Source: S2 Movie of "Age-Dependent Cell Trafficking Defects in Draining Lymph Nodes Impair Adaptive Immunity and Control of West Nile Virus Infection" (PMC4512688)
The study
The authors compare adult (4-month-old) and old (18-month-old) C57BL/6 mice after West Nile virus infection. They use cell transfers and two-photon microscopy to ask whether donor age affects how lymphocytes behave in the lymph node that drains the infection site.

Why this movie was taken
It is a higher-magnification view from S1 Movie, filmed in a living, anaesthetised adult mouse infected under the skin 48 h earlier with the milder Kunjin strain. Sorted naive CD4+ T cells from adult donors (green) and old donors (blue) were dye-labelled, mixed 1:1 and injected into this mouse; imaging began about 1 h later. Red is quantum dots injected into the blood, marking the vessel, a high endothelial venule (HEV) in the draining lymph node. Single panel, 3D rendering in a box. The printed clock (min:sec) runs from 0:00 to 48:23 over 76 frames, about 39 s apart. Scale bar 30 µm.

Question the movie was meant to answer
How do naive CD4+ T cells from adult and old donors behave in and around the HEV over time, and does donor age make any difference?

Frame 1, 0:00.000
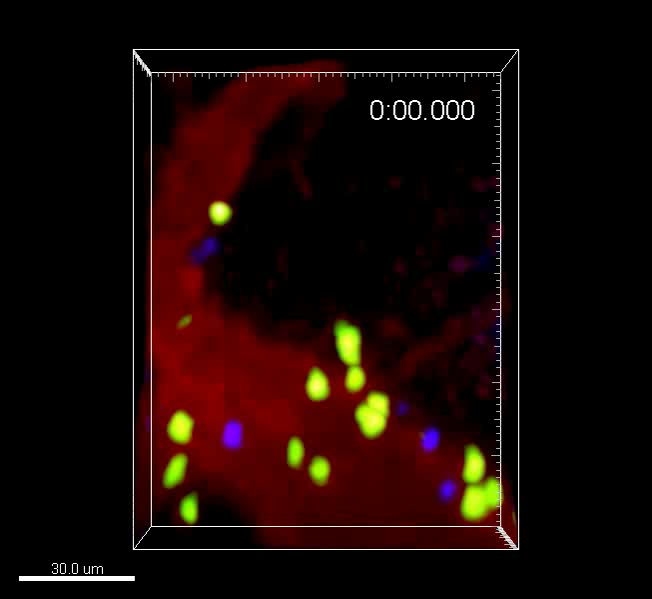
This is a lymph node's entry gate: a high endothelial venule, its plasma marked by quantum dots, where naive CD4+ T cells leave the blood. In other lymph node work, L-selectin catches PNAd on the tall endothelium and slows the cell to a roll, CCL21 signals through CCR7, and LFA-1 then grips ICAM-1 so the cell arrests, crawls and squeezes through the wall. Cells often pause in pockets within or beneath the endothelium before entering the parenchyma [PMC8487881]. Here both donor populations share one infected adult host, so a difference in adhesion, crossing or onward crawling would point to the T cells themselves rather than the aged node.

About an hour after transfer, recruitment is already under way. T cells lie over the broad vessel and along its margin, few clearly in the tissue beyond. Many adult-donor cells are oval or elongated, some in tight groups at the vessel edge, which probably reflects shared sites of arrest or exit; one beside the narrower limb is round. Projection cannot settle whether they are in the lumen, wall or perivascular space. Adult-donor cells, roughly fifteen, clearly outnumber the handful of old-donor cells despite the 1:1 injection, but that is probably local: in the wider view of the same vessel (S1 Movie) old-donor cells are nearly as numerous, many along other stretches. The imbalance here is therefore weak evidence for poorer entry of old cells.

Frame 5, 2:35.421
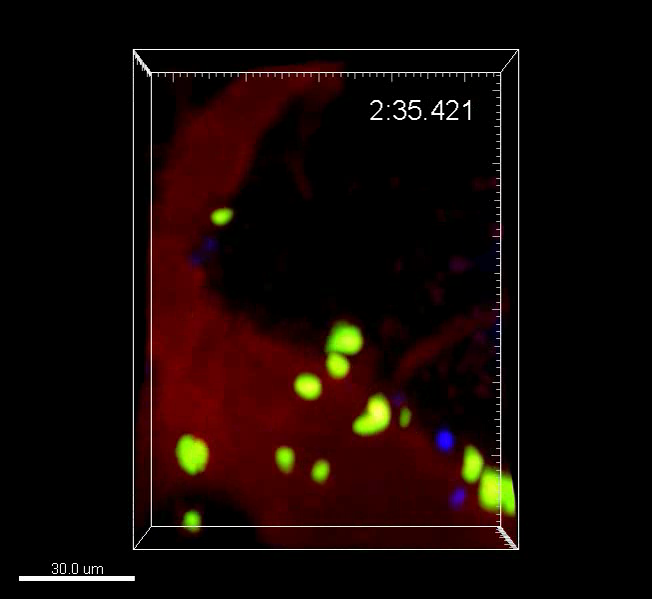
The attached T cells are crawling slowly and changing shape rather than streaming into the tissue. Two adult-donor cells over the lower vessel close a gap of about 10 µm and end up overlapping, while a cell in the group at the vessel margin shifts roughly 5 µm and its neighbour rounds up. That is about 1–3 µm/min, well below the roughly 9 µm/min reported for T cells in node parenchyma [PMC9715433], so these cells are probably still held by integrins on, within or just beneath the endothelium. Two old-donor cells near the margin move at a similar pace, 3–4 µm in total, giving no hint yet of an age defect.

Another old-donor cell creeps about 5 µm along the vessel by 1:57 (2.5 µm/min), then is gone by 2:35. It is lost at the same moment in the wider view of this vessel (S1 Movie), where a dim old-donor streak shows farther along the lumen in that frame only. Release into the bloodstream therefore fits better than a slow move out of the imaged depth, but one cell cannot show age-dependent adhesion.

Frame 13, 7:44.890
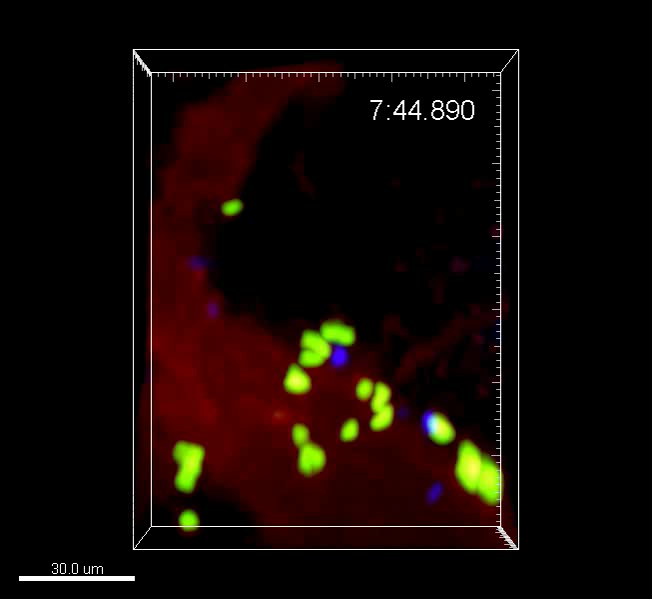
Recruitment continues while cells that have arrived stay and crawl slowly. An old-donor cell, absent at 3:14, appears beside the upper adult-donor group at 4:31 and is still there at 7:44, drifting only about 2 µm/min. It was probably caught from blood and held firmly, though it could have risen from deeper tissue; at least this old cell can remain at the HEV for minutes. By contrast, faint old-donor signals over the upper limb appear only at 4:31, as expected of cells passing or rolling with the flow.

Adult-donor cells mingle and separate: the curved body near the margin divides into several cells, so part of the elongation I described earlier was touching neighbours. Farther along, an adult-donor cell overlaps an old-donor cell from 4:31 onward. Naive cells rarely need each other here, so shared crawling routes or endothelial pockets are likelier than specific binding. Neither population has clearly moved deep into the parenchyma.

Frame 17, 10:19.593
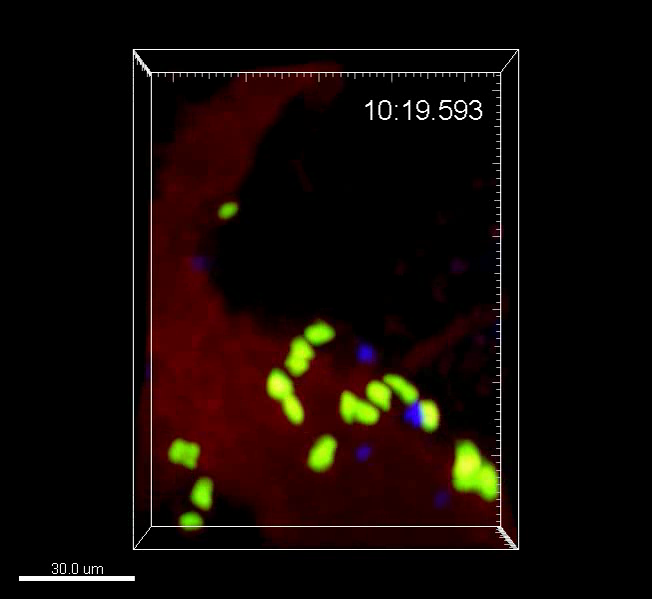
The T cells held at the venule are actively crawling, each on its own course, while the blood keeps bringing in others. Three or four adult-donor cells at the margin shift about 5 µm one way as the neighbouring old-donor cell moves about 7 µm the other, so flow or tissue drift cannot explain both. Both speeds, roughly 2–3 µm/min, still fit integrin-supported crawling on or within the wall. Farther along, an adult-donor cell stretches out along the margin, probably polarising, and two adult-donor cells near the lower edge pull apart.

A new old-donor cell appears over the vessel at 9:02 and barely moves through 10:19, which suggests firm arrest. Dim adult-donor signals seen in single frames at changing places are probably cells passing or rolling without stopping. One faint old-donor signal over the upper limb stays put throughout, so not all such signals there are transient, as I had implied. The mixed-age pair moves about 4–5 µm together, consistent with a shared path. No clear age difference in motility shows yet.

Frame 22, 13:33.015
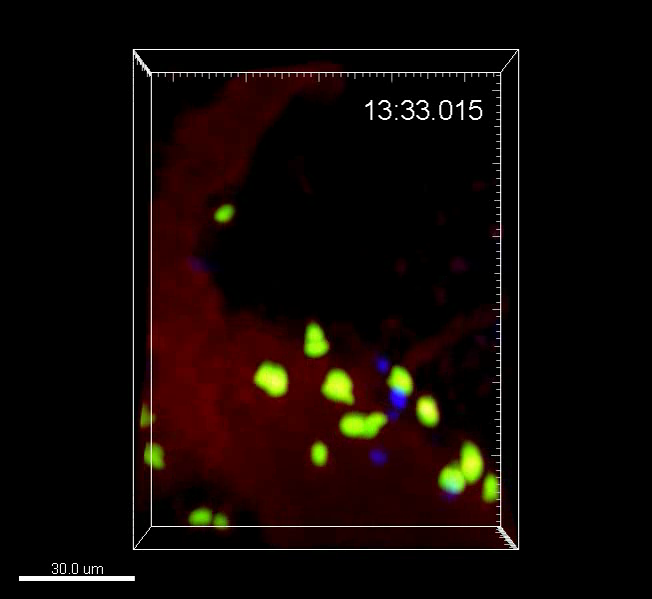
The attached T cells are sorting themselves by individual crawling, and contacts between them prove temporary. The mixed-age pair comes apart: its old-donor cell ends up against a different adult-donor cell, leaving its former partner about 9 µm away, which strengthens the case for shared paths over specific binding. A second, smaller old-donor signal also emerges there, so two old-donor cells may have overlapped. Nearby, one adult-donor body over the vessel stretches and resolves into two by 12:15; one stays while the other moves about 11 µm to join another cell. Division in minutes is implausible, so these were overlapping cells, one crawling at about 3–4 µm/min.

Two old-donor cells move about 4–5 µm, slower than that adult cell but similar to others. One adult-donor cell travels roughly 8 µm from the lower vessel edge into the area without plasma signal. This may be onward movement into perivascular tissue, although depth is unresolved. The round cell beside the narrower limb barely moves, consistent with prolonged arrest or confinement.

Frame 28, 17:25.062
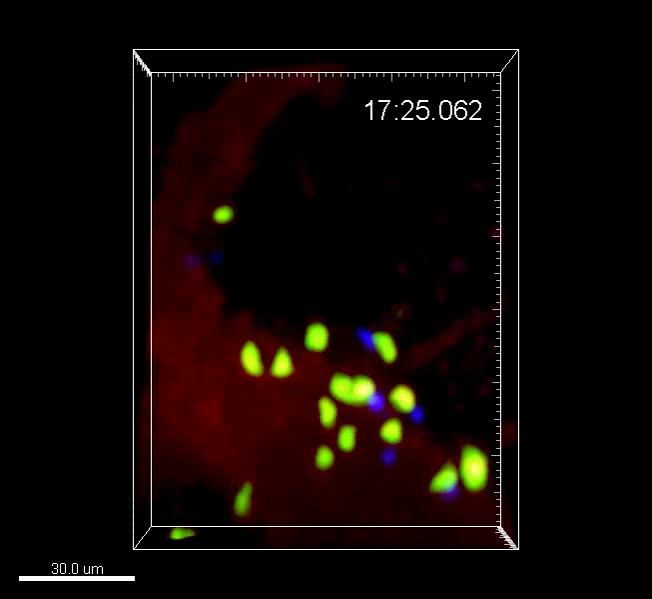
Recruited T cells of both ages keep patrolling the venule wall, and here an old-donor and an adult-donor cell do the same thing side by side. Both crawl toward the vessel margin and stretch out as they go, covering about 8 and 10 µm (2–2.5 µm/min). The shared direction and elongation suggest polarised crawling along one route, perhaps toward an exit site, though neither is seen crossing.

Adult-donor groups keep reshuffling: one body over the vessel opens into two cells 8 µm apart, while a cell from a neighbouring pair joins another group, briefly making a trio. The old-donor cell of the former mixed pair drifts about 5 µm to yet another adult cell, again suggesting incidental contact.

Dim adult-donor signals still appear for single frames, probably cells passing in the blood. Another old-donor signal brightens gradually at the margin from 16:07, more like a cell rising from depth than a sudden catch. The round cell beside the narrower limb remains parked.

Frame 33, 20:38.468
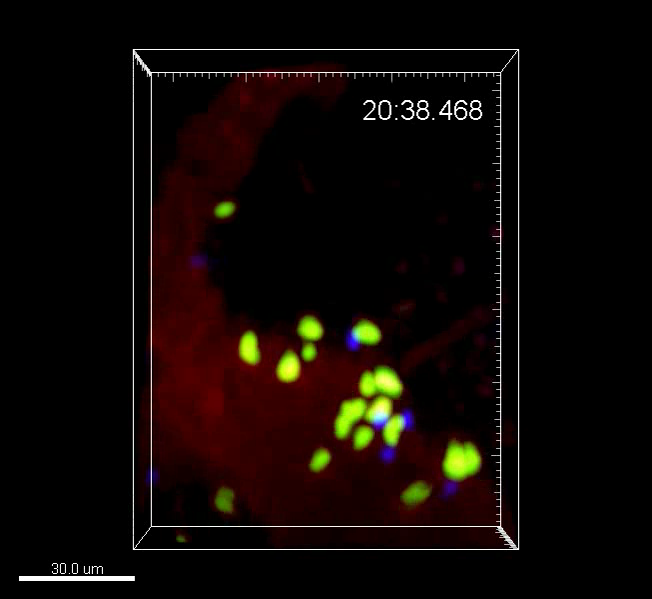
Adult- and old-donor T cells keep crawling and regrouping at the venule instead of moving straight into the node. Three adult-donor cells over the vessel converge into one clump by 19:21, then begin to loosen, so this was another passing encounter, probably where routes or endothelial pockets coincide. The pair that had stretched toward the margin has not clearly exited: both cells shift together along it, the old one about 3 µm and the adult about 6 µm, and the adult shortens. They were probably probing rather than committed to crossing.

Farther along, an adult-donor cell elongates, leaves its old-donor neighbour nearly stationary and travels about 8 µm, then rounds and dims. Dimming could mean movement in depth, as in transmigration, but rounding or partial exit from the volume would look similar. Another adult-donor cell moves about 5 µm farther into the plasma-free area while dimming, which fits early onward migration. The old cell's stillness is not an age effect by itself, since the round adult-donor cell also remains parked.

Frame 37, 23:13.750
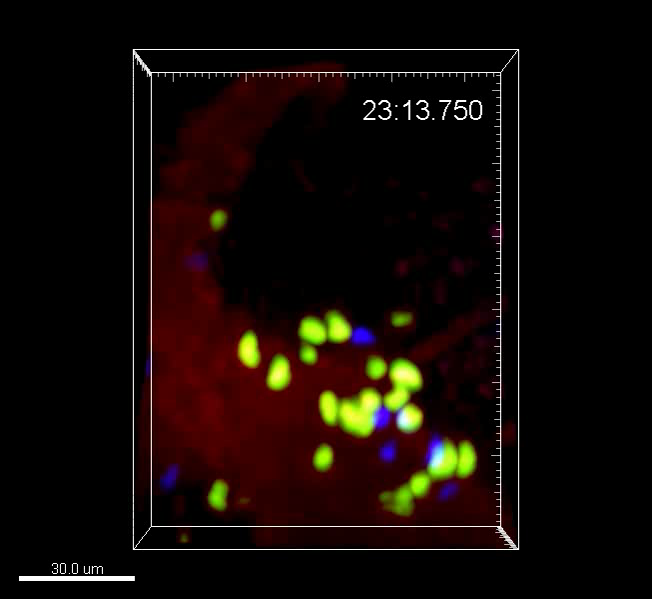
The blood still delivers cells to the wall, and T cells of both ages slip past one another there. An old-donor cell, absent at 21:17, is bright near the far margin at 21:55, then creeps about 3 µm until it overlaps an adult-donor cell. Its abrupt appearance and slow crawl suggest capture from flow, which shows that old cells can still be recruited.

The upper mixed pair separates: the adult-donor cell passes across its old-donor partner and crawls about 8 µm along the margin (3 µm/min), while the old cell nets 2–3 µm. Farther along, another old-donor cell stays superimposed on an adult-donor cell as both move, so the populations still overlap in speed.

A faint adult-donor signal brightens gradually in the plasma-free area from 21:17, possibly a cell entering the imaged depth within perivascular tissue. The parked round cell now advances about 3 µm while a nearby old-donor cell stays fixed, so its arrest was probably a pause rather than permanent confinement.

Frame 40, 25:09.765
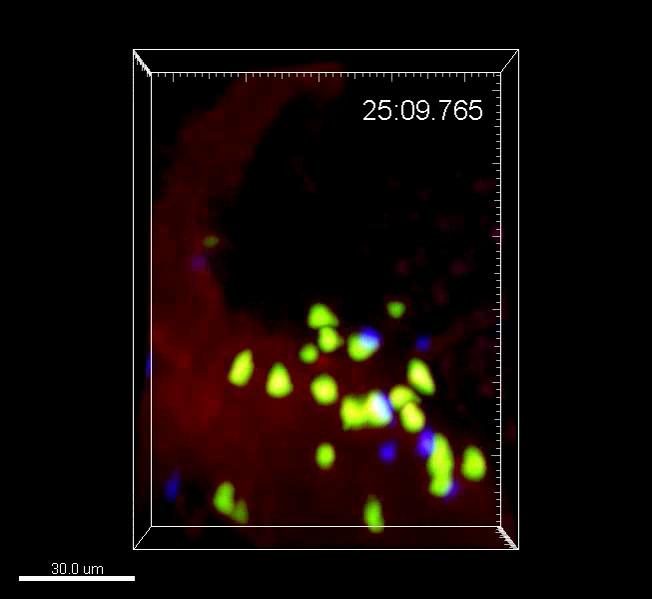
T cells of both ages keep breaking old contacts and forming new ones as they crawl along the venule, at about 2–4 µm/min. An adult-donor cell over the vessel travels about 7 µm to the nearly still old-donor cell at the upper margin and overlaps it, while two neighbouring adult-donor cells slide around each other. Farther along, the old-donor cell that had moved superimposed on an adult-donor cell leaves it and nears another old-donor cell beside the central group. Cells of both ages can thus act as the mobile partner, and one of each stays almost fixed over the vessel.

The formerly parked adult-donor cell advances another 6 µm while shrinking and dimming, strengthening the case for a pause followed by movement, probably partly in depth. An adult-donor cell near the lower edge gathers from a broad, irregular shape into a compact, elongated one as it moves about 7 µm, probably repolarising. A small old-donor signal emerges near the thin plasma-filled branch from 24:31; whether it arrived by blood or rose from depth is unclear.

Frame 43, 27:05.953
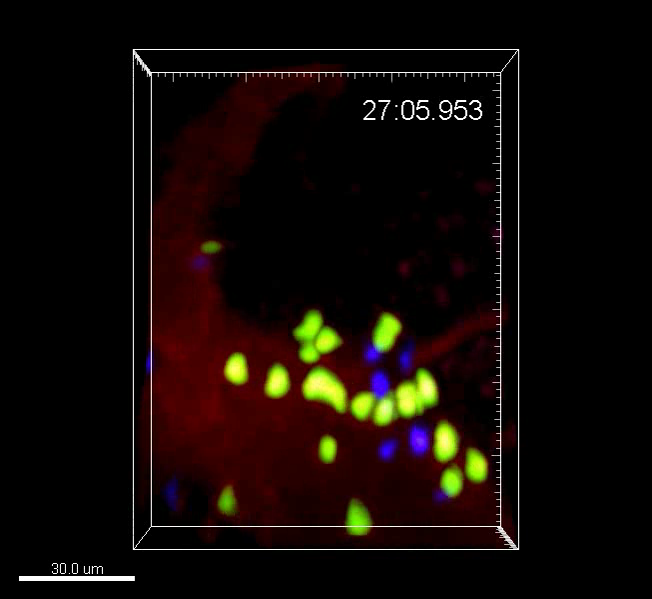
T cells of both ages are still probing the venule wall, and now old-donor cells do much of the visible moving. One leaves the adult-donor cells in the central group and crawls about 6 µm (3 µm/min) while its neighbour barely shifts. Another, the small cell near the thin branch, covers a similar distance toward the main vessel and elongates, so it is actively crawling there. Neither looks impaired.

The upper mixed pair overlaps completely by 26:27, then separates as the adult-donor cell joins another adult-donor cell. That second cell moved back toward the margin, which weakens my suggestion that it was migrating onward; cells probably also search back along the wall or perivascular space.

Among the central adult-donor cells, one moves over to its neighbour to form a curved body, again contact rather than one stretched cell. Near the lower edge, an adult-donor cell fades gradually, fitting movement in depth, though exit into tissue remains unproven.

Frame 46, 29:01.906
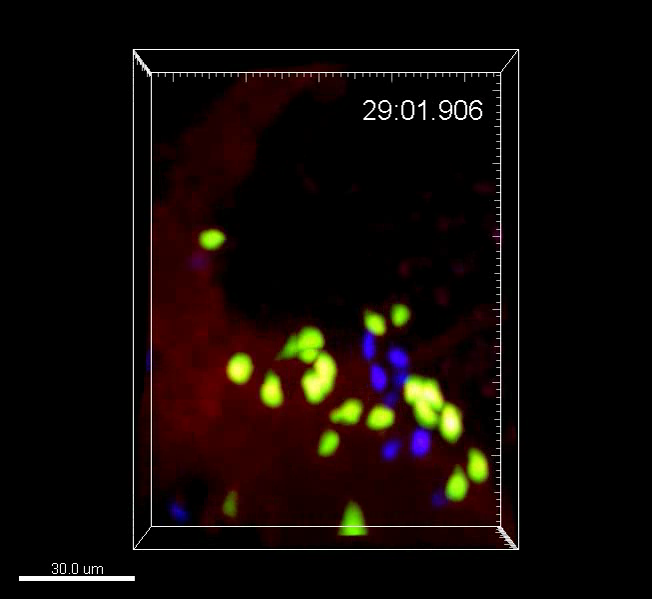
The T cells keep searching the venule wall instead of leaving it, and the exchange of neighbours goes on in both age groups. The adult-donor cells that joined beside the thin branch part again and end about 7 µm apart at the margin, while two central ones meet briefly, then separate. In the nearby trio, one adult-donor cell narrows into a dim wedge and slides about 7 µm past its neighbours, probably polarised and crawling beneath or between them, though no crossing is resolved.

The dimmed adult-donor cell beside the narrower limb becomes large and bright again, so its fading was reversible and I should not have treated it as evidence of onward movement. It probably shifted in depth and returned.

Old-donor cells show the same mix: one near the lower edge crawls about 5 µm (2.5 µm/min), while two over the vessel barely move. A small old-donor signal emerges from behind a central adult-donor cell, more likely uncovered than newly recruited.

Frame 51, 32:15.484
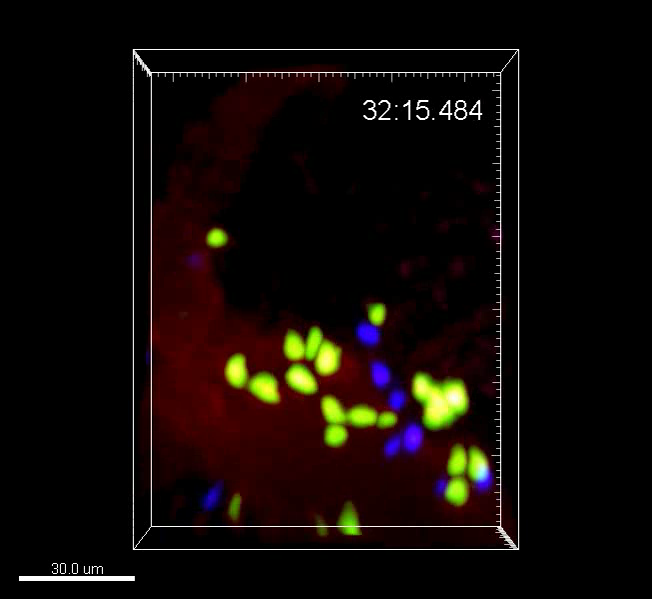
Old-donor T cells are now among the most active crawlers, which argues further against a general motility defect. One near the lower edge travels steadily about 9–10 µm (3 µm/min), elongated by the end. Another, at the upper margin, covers roughly 8 µm until it overlaps a second old-donor cell. A third brightens at the field's edge from 29:40 and advances to overlap an adult-donor cell; gradual entry fits crawling into view better than sudden capture from blood.

Adult-donor cells reshuffle as before. One slips from the clump beside the thin branch, touches an old-donor cell at 30:19, then rejoins the clump, so this contact too was brief. Another emerges beside the lower pair, probably from beneath a neighbour.

The narrow wedge thins and vanishes by 30:58, and the outer adult-donor cell near the thin branch fades away by 31:36. Both probably moved in depth, perhaps crossing or migrating onward, but the earlier reversible fading means neither counts as proven exit.

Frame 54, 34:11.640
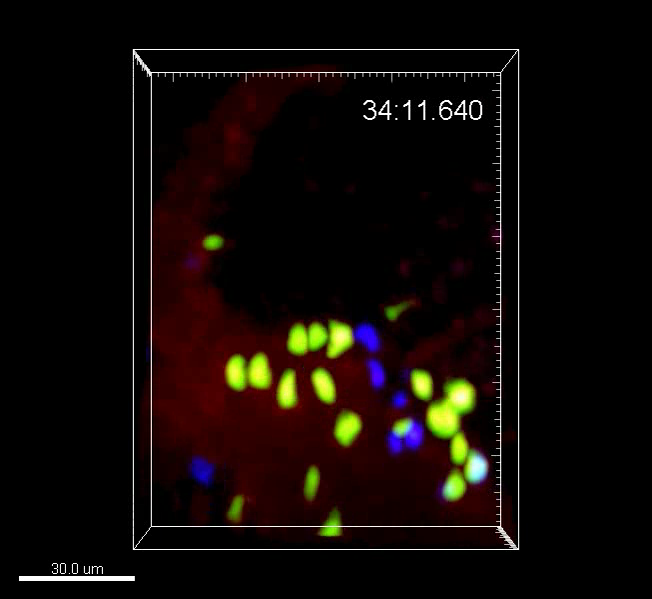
T cells of both ages keep crawling over the venule, and one adult-donor cell now gives the most suggestive sign yet of onward movement. It leaves its nearly still old-donor neighbour at the upper margin, moves about 5 µm into the plasma-free area and narrows, with a thin process pointing the way it travels. That shape fits a polarised cell pushing a leading edge through a confined path, perhaps perivascular, though depth is unresolved and it dims, so exit is not proven.

Over the vessel, the central adult-donor row breaks up: two cells overlap into one body, another moves off about 6–7 µm, and the smallest slides onto the old-donor pair. A dim adult-donor cell near the lower edge brightens as it covers about 11 µm in uneven steps (nearly 6 µm/min), unusually fast here and possibly less tightly held.

The active old-donor cell near the lower edge advances another 7 µm (3.5 µm/min) and rounds up, while those at the upper margin barely move, so both modes persist within that age group.

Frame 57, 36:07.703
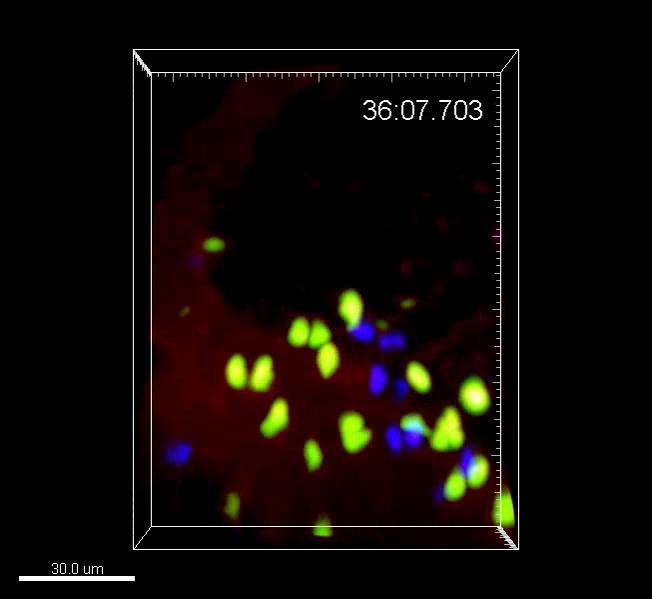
T cells of both ages keep searching the wall, but one adult-donor cell now moves beyond the plasma-marked margin. After sitting at the end of the upper row until 34:50, it travels about 8 µm in the next 77 s (roughly 6 µm/min), staying large and bright. The pause then quick move suggests release from a holding site into perivascular space, a better candidate for onward movement than cells that merely dimmed. The earlier cell with the thin process shrinks to small spots, probably leaving the imaged depth; its exit remains unproven.

Old-donor cells perform comparably: the overlapping upper pair separates by about 7 µm, one of the two ending some 5 µm outside the vessel's margin near the thin branch, so stepping past the plasma edge is not confined to adult-donor cells. The roaming cell near the lower edge covers another 7 µm (nearly 4 µm/min).

Two central adult-donor cells go opposite ways, one toward the margin and one away, each by 7–8 µm, so they crawl independently rather than drift with flow. Another adult-donor cell enters gradually at the field's edge from 34:50, more like crawling in than capture.

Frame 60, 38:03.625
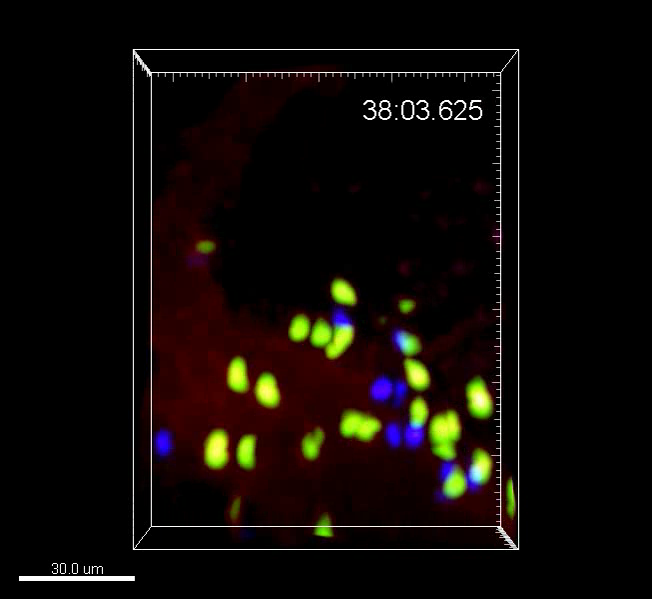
The blood is still delivering cells, and an adult-donor cell seems to be caught in the act. At 37:24 two adult-donor bodies appear over the vessel beside a roaming old-donor cell, about 10 µm apart and linked by a dim smear; by 38:03 one bright, firm body remains near the second position. This may be a single rolling cell recorded at several depths as it slowed and arrested, though one cell sticking while another detaches would look similar.

Beyond the plasma margin, the adult-donor cell advances another 5 µm, slowing to about 2.5 µm/min. The neighbouring old-donor cell moves about 6–7 µm (3.3 µm/min) in a similar direction and tapers, while an adult-donor cell from the margin elongates and closes in behind it. Both ages probably share a route here, although the old cell has not clearly left the wall.

The old-donor cell beside the arrival site crawls 5 µm, so comparable motility continues in both ages.

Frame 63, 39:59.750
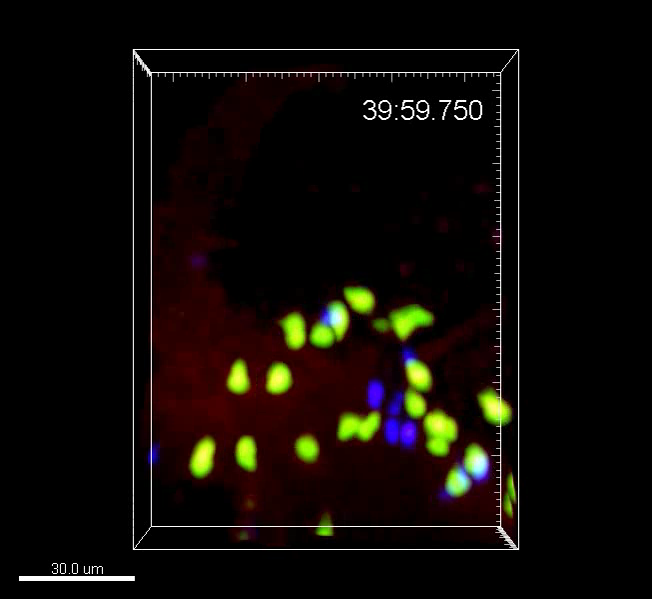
Adult-donor T cells are still changing partners and direction at the venule margin, and the best candidate for exit is not heading deeper. The cell beyond the plasma margin turns and travels about 5 µm alongside it (2.4 µm/min), so it may be following a perivascular path. Behind it, an adult-donor cell advances about 5 µm to overlap its old-donor neighbour, which does not follow outward, weakening my suggestion that both ages share an onward route here.

Near the thin branch, an adult-donor cell slips about 5–6 µm off an old-donor cell and merges in view with a small adult-donor signal that had been brightening. The old-donor cell it leaves sits about 7 µm outside the broad vessel's margin, so at least one old cell is also beyond the plasma edge.

The round adult-donor cell that had stayed beside the narrower limb since the start, already dimming, is gone at 38:42. Long retention followed by loss between two frames suggests release into blood, but its fading also fits a final move in depth. A second bright adult-donor cell appears in the upper row at 38:42 and stays; capture from blood or emergence from depth would both fit. Adult-donor cells over the lower vessel all persist, supporting firm arrest, and several central old-donor cells barely move.

